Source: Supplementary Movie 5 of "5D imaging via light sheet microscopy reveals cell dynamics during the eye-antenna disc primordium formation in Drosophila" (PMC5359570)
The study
The authors film living Drosophila embryos from stage 13 to 16 with a dual-illumination light sheet microscope and track cells of the eye-antenna disc primordium (EADP), the precursor of the larval eye-antenna disc. The embryos carry CD-GFP (an enhancer of eye gone, used as the EADP marker) and en-GAL4 driving UAS-H2B-RFP (nuclei of engrailed-expressing cells).

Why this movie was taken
It follows individual cells within the EADP late in the recording (about stage 16). It shows computer-made 3D surfaces of tracked cells in a tilted view, not raw fluorescence. Orange: EECs, the engrailed-expressing cells belonging to the EADP, that also express CD-GFP. Green: other CD-GFP-expressing EADP cells. Magenta: two selected CD-GFP-expressing cells that are not EECs, in the left primordium. Track lines are coloured by time, blue (198 min) to red (276 min); thicker lines belong to the magenta cells. Stacks were taken every 3 min at 25 °C. Grid 20 µm.

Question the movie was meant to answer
How do EECs and the non-EEC cells near them move and become arranged relative to each other over this period?

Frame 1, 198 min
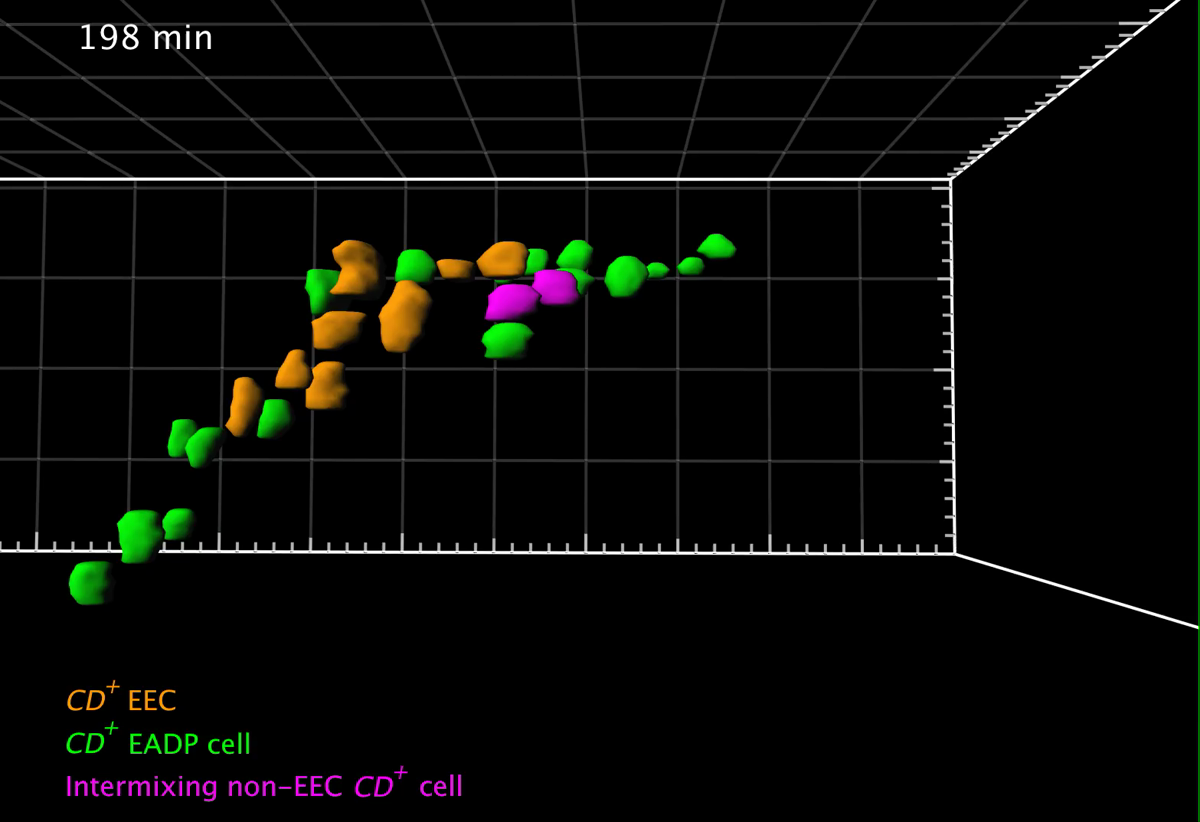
The eye-antenna disc primordium is a small group of embryonic head ectoderm cells set aside to build the larval disc that later forms the adult eye, antenna and much of the head capsule. Its cells switch on the *eye gone* CD enhancer, and a subset, the EECs, also express Engrailed, a transcription factor that in trunk segments marks the posterior compartment, where actomyosin cables along compartment boundaries keep neighbouring populations apart (PMC6302072). The authors' companion movie of this embryo labels the EECs fully invaginated by 162 min, so these cells should already lie inside the head, and each track will combine shared tissue transport with a cell's own change of neighbours. The test is whether EECs and non-EECs keep a boundary or intermix.

At 198 min the tracked EECs lie mostly in the middle of a bent chain, with non-EEC cells toward both ends and a few already among them. In the companion dorsal view, left and right primordia are two separate rows, and this chain matches the left row alone. The two selected non-EECs sit side by side, just beneath one EEC and close to other non-EECs, separated from the next large EEC by a gap. That gap need not be empty, since only tracked cells are rendered. No track has built up, so motion cannot yet be judged.

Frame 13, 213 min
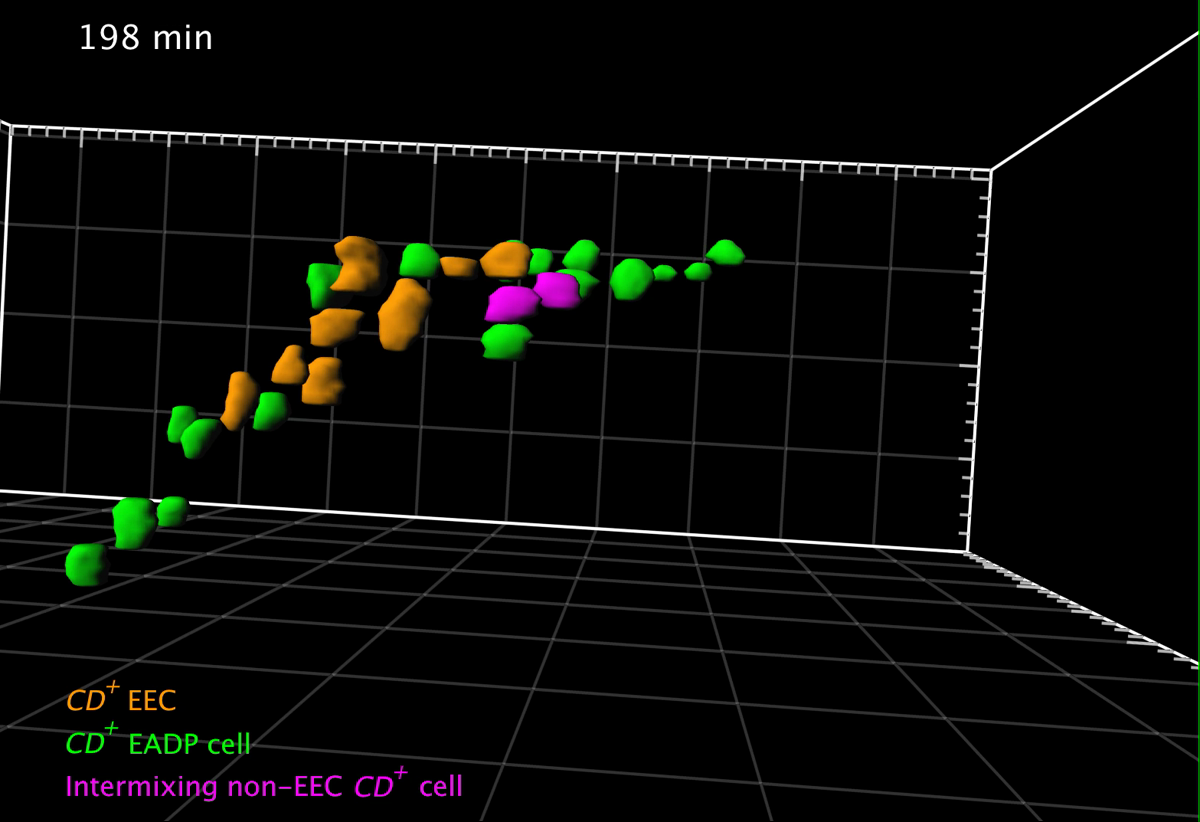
The primordium has not changed: the movie's own clock still reads 198 min, and only the viewpoint tilts, so the small apparent shifts between cells are not migration.

The axes shown meanwhile, posterior and ventral, give the arrangement an anatomy. The tracked cells of the left primordium form a band running from anterior-ventral to posterior-dorsal, with EECs in its middle and non-EECs at both ends, so its two arms are the two ends of one row seen from the side.

The two selected non-EECs therefore start just ventral to the posteriormost EEC and behind the large elongated EEC, at the posterior edge of the EEC territory. The tilt also exposes a non-EEC partly hidden behind that posteriormost EEC, so the populations already adjoin there, with no clean straight border. The authors label the selected pair "intermixing", but only their coming tracks can show whether they move in among the EECs.

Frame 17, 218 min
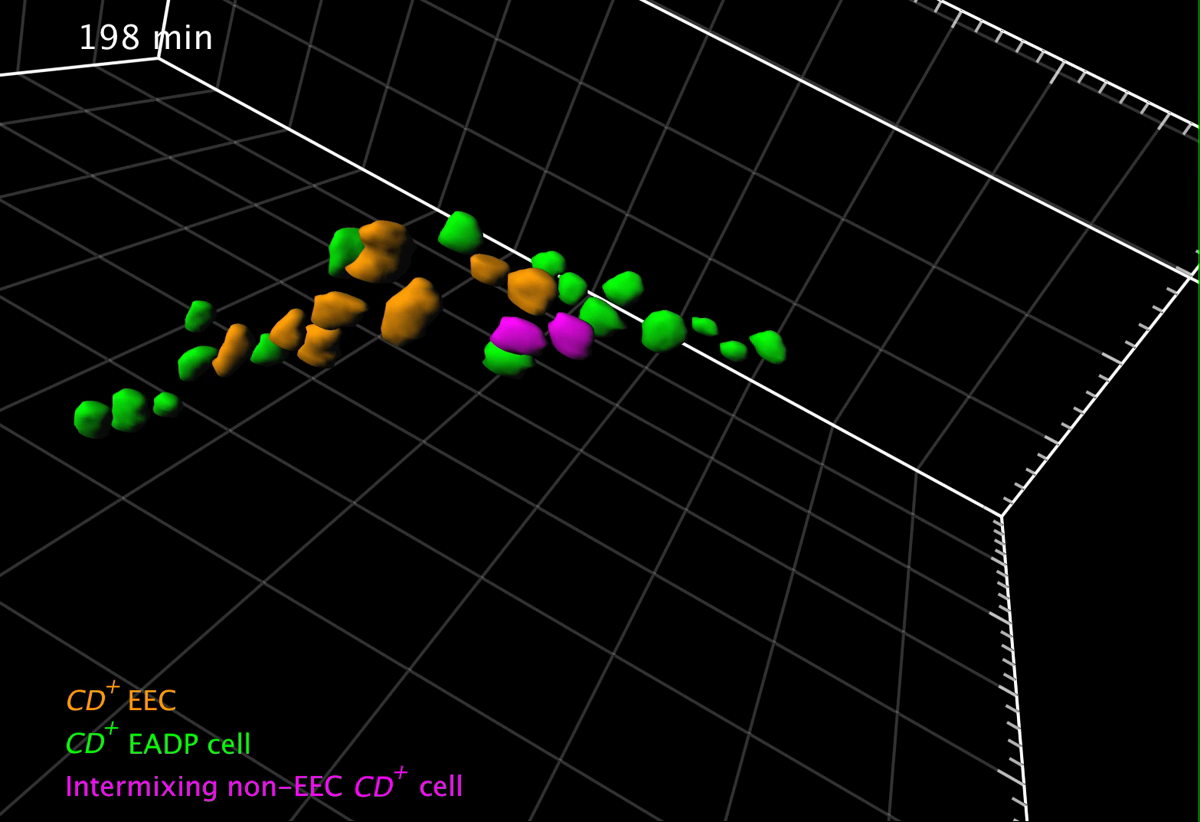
The primordium still has not moved: the clock holds at 198 min, no tracks have grown, and the whole set of cells turns with the reference grid. What the turn adds is depth, so real neighbours can be told from cells that merely lined up in one view.

In the EEC-rich arm, a non-EEC stays tucked against EECs from both angles, so the populations probably already interdigitate there. By contrast, two non-EECs at the outer edge of that group separate, showing that they had overlapped in projection. The selected pair remain together beside the posteriormost EEC and another non-EEC, with their gap to the large elongated EEC still open. That gap is roughly a cell's width or more, and untracked cells could fill it.

The arms now spread into a V because the row also runs in depth: its anterior-ventral end lies nearer the left flank and its posterior-dorsal end nearer the midline. It is still one row, the left primordium, with six or so EECs anteriorly and two EECs at its posterior end.

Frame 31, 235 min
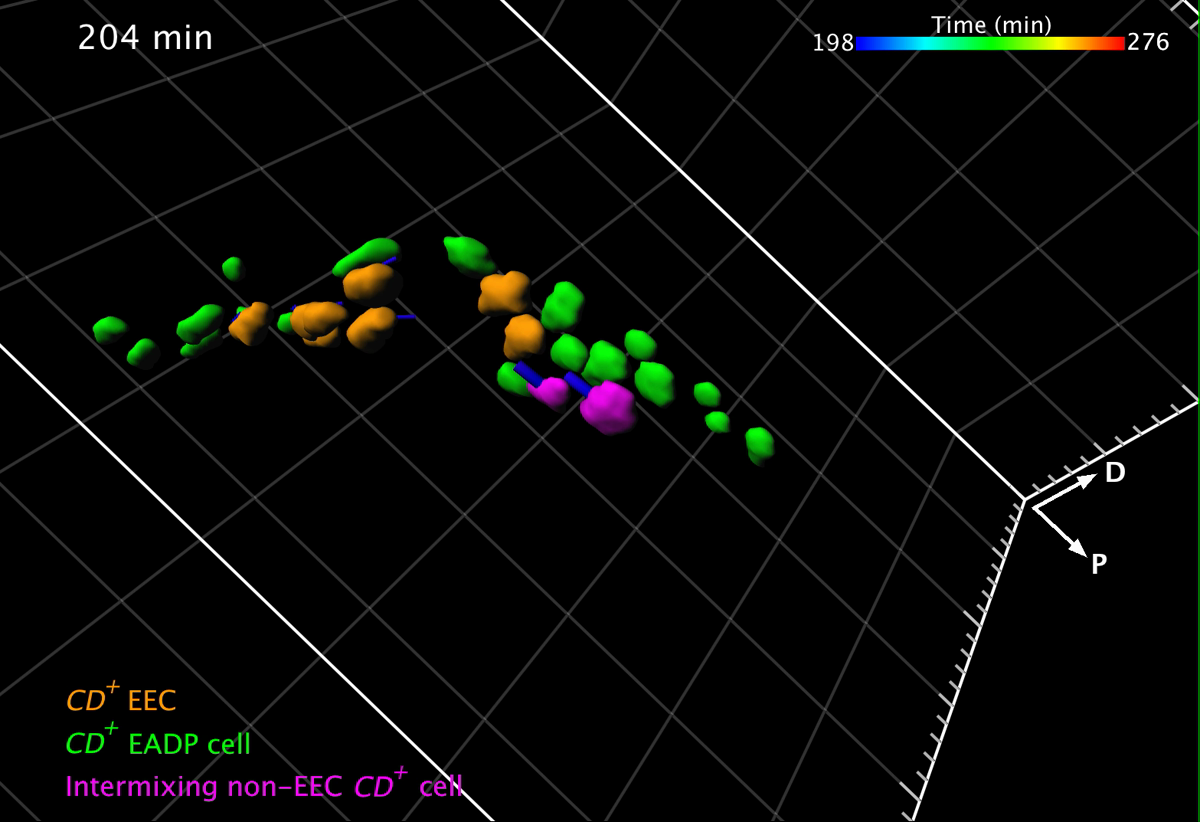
The two selected non-EECs now move independently of their surroundings. The real clock advances only 6 min, to 204 min, and after the view stops turning both cells shift posteriorly by about 5 µm, roughly one cell width. Their tracks trail anteriorly and nearly parallel. The nearby EECs and the non-EECs dorsal to the pair shift much less, so shared head-involution transport alone cannot explain this step. The pair slides along those neighbours and uncovers the non-EEC behind it, while opening space from the posteriormost EEC. So far this is neighbour change without entry among the EECs.

Meanwhile, at least two EECs of the anterior group move the opposite way, anteriorly and outward toward the flank, and the gap between the two EEC groups widens. The tissue is therefore deforming unevenly, perhaps through local cell crawling or junction remodelling, or because untracked tissue pulls on it; the tracks cannot separate these. Cell outlines also vary with surface reconstruction, so the unequal sizes of the selected pair need not mean growth or shrinkage.

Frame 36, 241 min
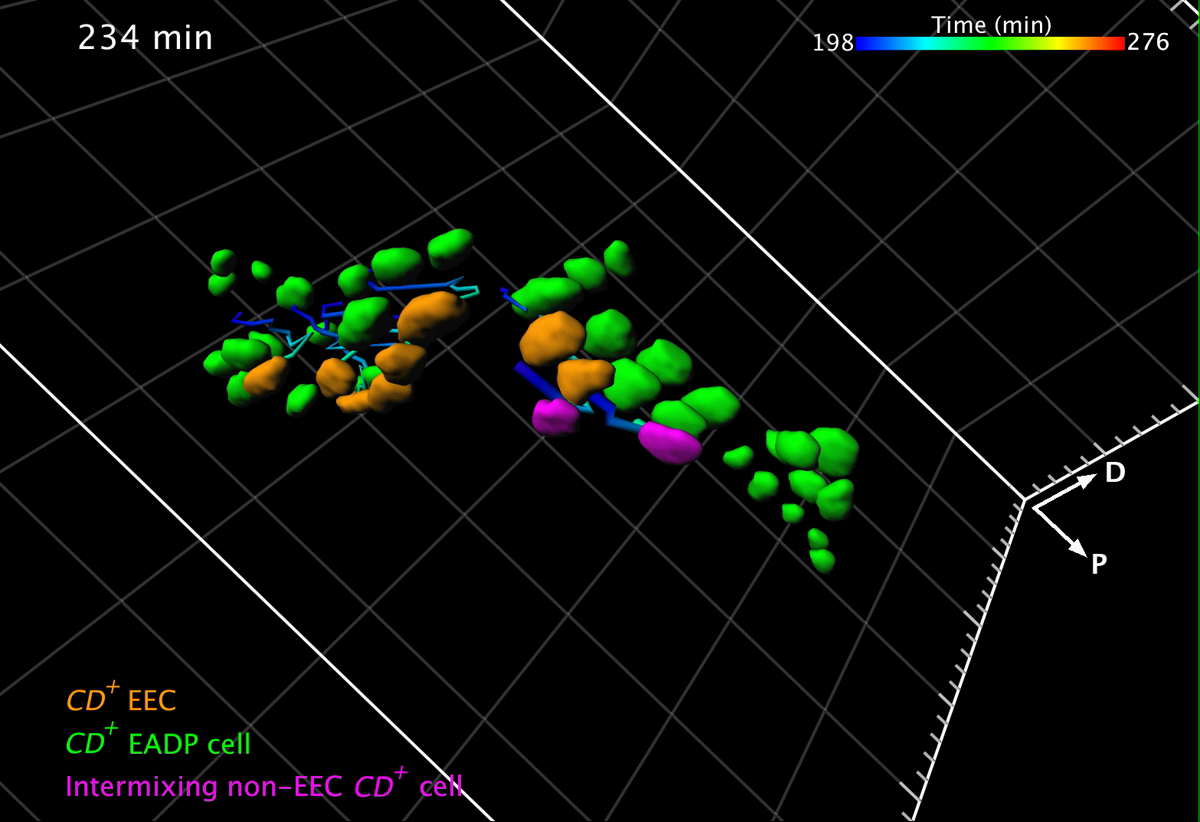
The selected pair splits as cells around it change neighbours, the first convincing sign of rearrangement between the two identities. By the movie's clock (204 to 234 min), both cells first drift posteriorly. The anterior one then doubles back, leaving a hooked track, while the other pauses and steps further posteriorly; most of their separation comes after 228 min, reaching about 12 µm between centres, twice the starting distance. The two nearby EECs also advance posteriorly, so the pair's earlier lead was temporary. The hindmost EEC draws level with the lagging cell along the body axis and lies dorsal to it. Shared transport could carry the advance, but this reordering needs local slippage, probably junction exchange or crawling.

In the anterior part of the row, EECs also disperse among non-EECs; one of them approaches the posterior EEC pair until 222 min, nearly closing the EEC chain, then retreats. More non-EEC surfaces appear, notably a new posterior cluster. Recruitment into CD-GFP expression is plausible, since the authors report elsewhere that outer cells of the primordium switch on CD-GFP before inner ones, though division or cells crossing the detection threshold could look the same.

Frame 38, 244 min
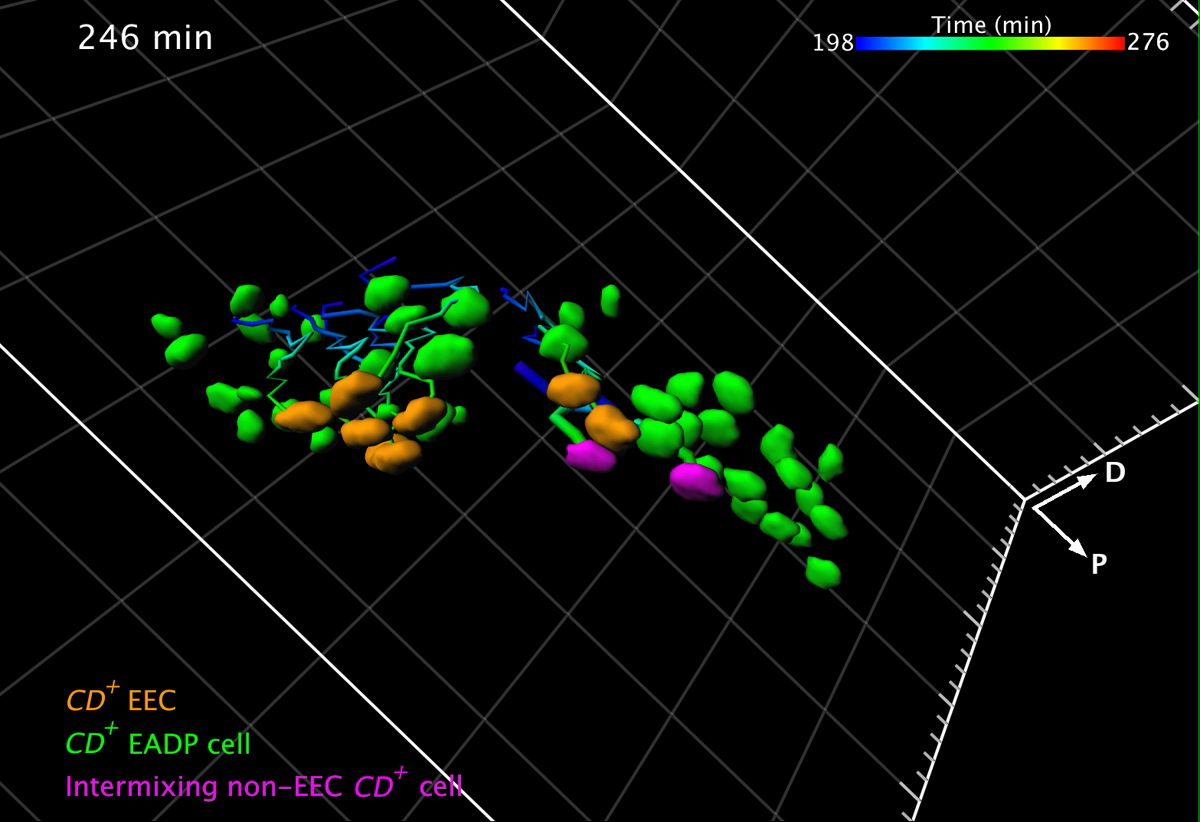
The posterior part of the left primordium now moves as a unit, consistent with head involution. From 234 to 246 min on the movie's clock, the selected pair and the two EECs beside it each advance posteriorly by about 5 to 6 µm, slightly more than a cell width, with almost no dorsoventral change. In the companion dorsal view of this embryo the overlying Engrailed stripes move anteriorly meanwhile, so this is the primordium sliding beneath other tissue, not a shift of the whole embryo. The anterior selected cell ends its backtracking and heads posteriorly, while the pair keeps nearly the same spacing. The hindmost EEC stays about 5 µm from the lagging cell, dorsal to and level with it by 246 min, so these neighbours mostly hold.

The anterior EECs gather into a tighter group as the one nearest the selected cells rejoins them, leaving large non-EECs dorsal to them. This partly reverses the earlier dispersal; selective adhesion or converging flow could cause it, though depth may exaggerate it. Non-EECs also bridge the space to the posterior cluster, by movement or new detection.

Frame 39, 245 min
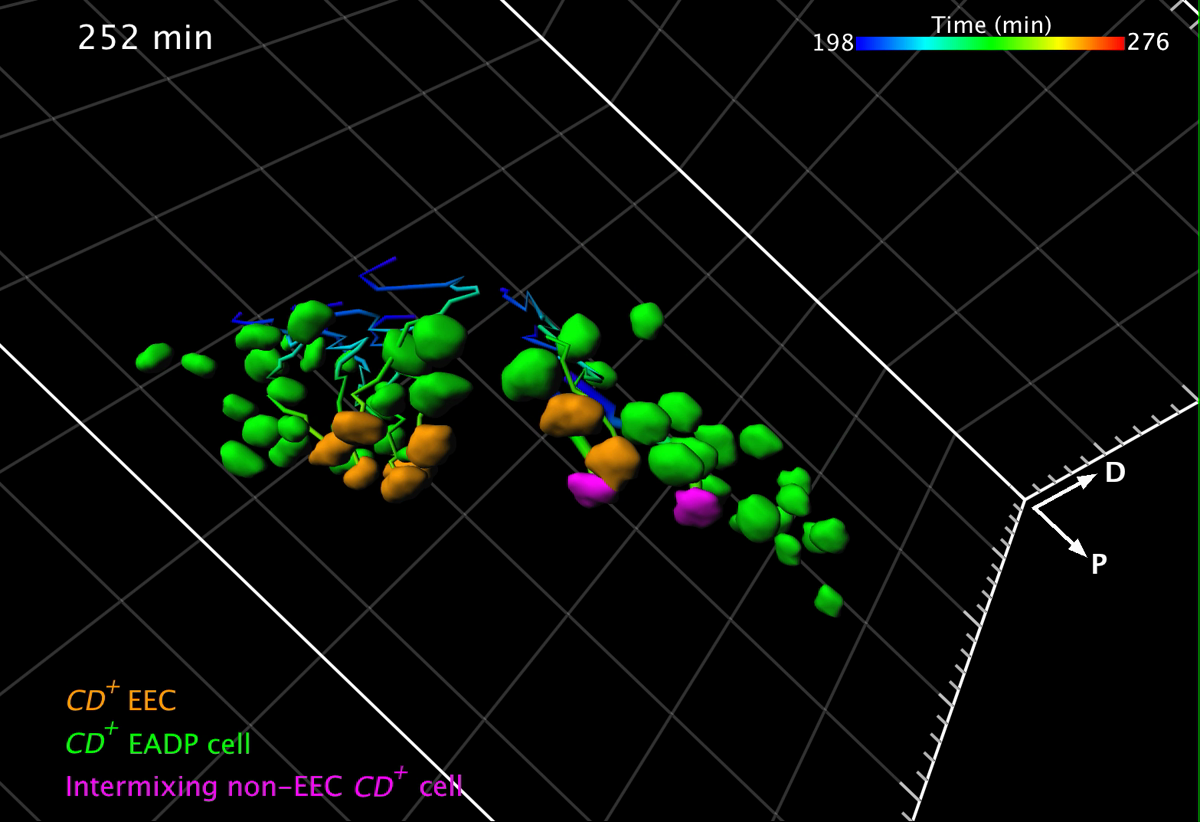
The left primordium is still being carried mostly as a unit, while its neighbour exchange has nearly paused. In 6 min (246 to 252 on the movie's clock), the selected pair and both adjacent EECs move posteriorly and outward toward the left flank by about 3 µm, a little over half a cell width and about the same pace as before. The pair keeps its spacing, and the lagging cell holds its place beside the hindmost EEC. Coherent drift like this fits head involution pulling on a connected sheet and needs no directed crawling; the outward part may partly be a slight roll of the embryo. It also suggests that the earlier reordering came in a burst and that cell contacts have since held.

The anterior EEC group drifts the same way, but its EECs do not move uniformly: the outermost closes on its neighbour, so the group stays compact, with non-EECs still around and between its members. A large non-EEC also now lies just anterior to the posterior EEC pair. It could be a shifted neighbour or a newly segmented cell; without a clear track for it, I cannot count this as intermixing.

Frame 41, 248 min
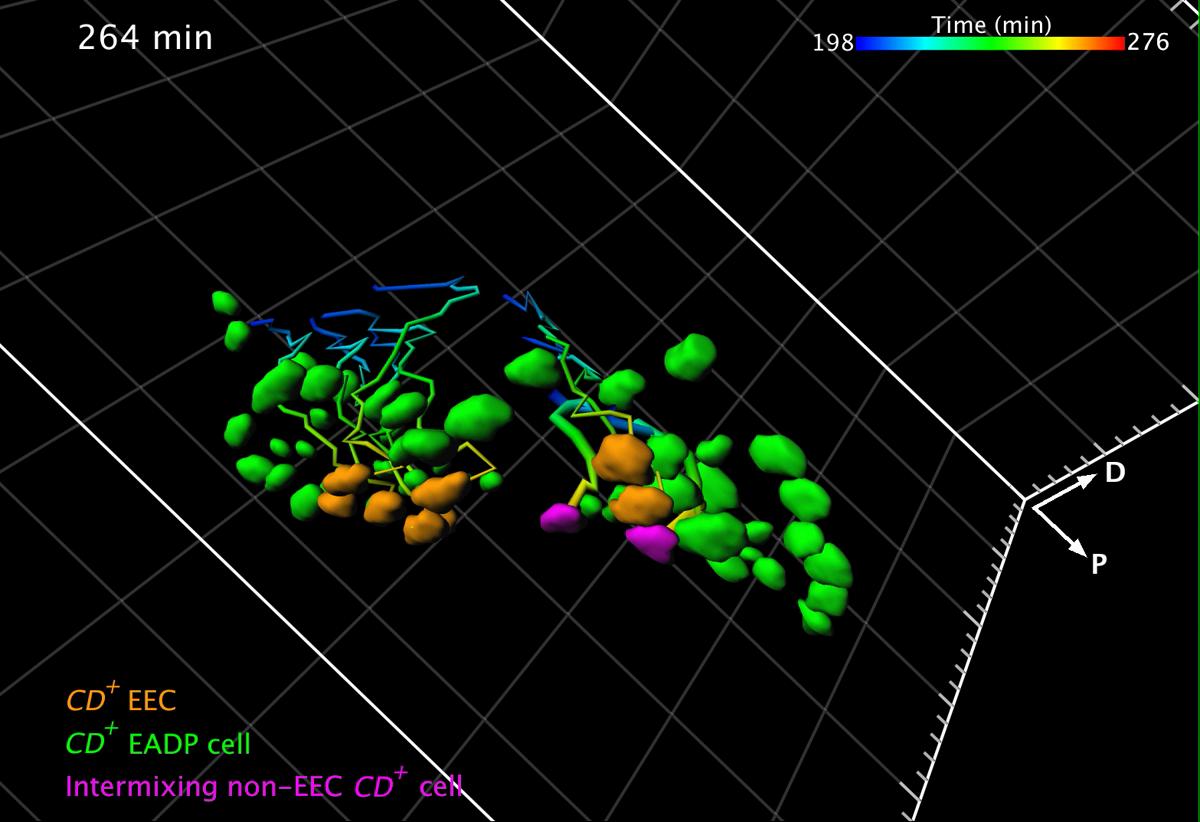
Neighbour exchange resumes in the left primordium, so the pause I inferred was brief and those contacts had not stabilised. From 252 to 258 min on the movie's clock, both EECs step about 4 to 6 µm, mainly posteriorly and also dorsally and toward the midline, while the selected non-EECs barely move. The hindmost EEC thus leaves the lagging selected cell, their distance doubling to about 8 µm, and lies between the pair along the body axis. By 264 min all four shift outward and ventrally. The leading selected cell shifts furthest and comes against the hindmost EEC, while the lagging one stays apart, with a small non-EEC now visible in the gap. This partner swap is strong evidence for rearrangement between identities; local slippage, probably junction exchange, must add to shared transport.

Most EECs of the anterior group make a similar two-step shift. In the companion dorsal view the surrounding Engrailed stripes also rock, first toward the right and then by roughly 4 µm toward the left, so much of the shared sideways motion is probably a roll or twitch of the whole embryo; the partner swap is relative and remains. The anterior EECs remain grouped at the posterior-ventral edge of their non-EEC neighbours. The posterior non-EECs now form a curved row, but without tracks its origin is unclear.

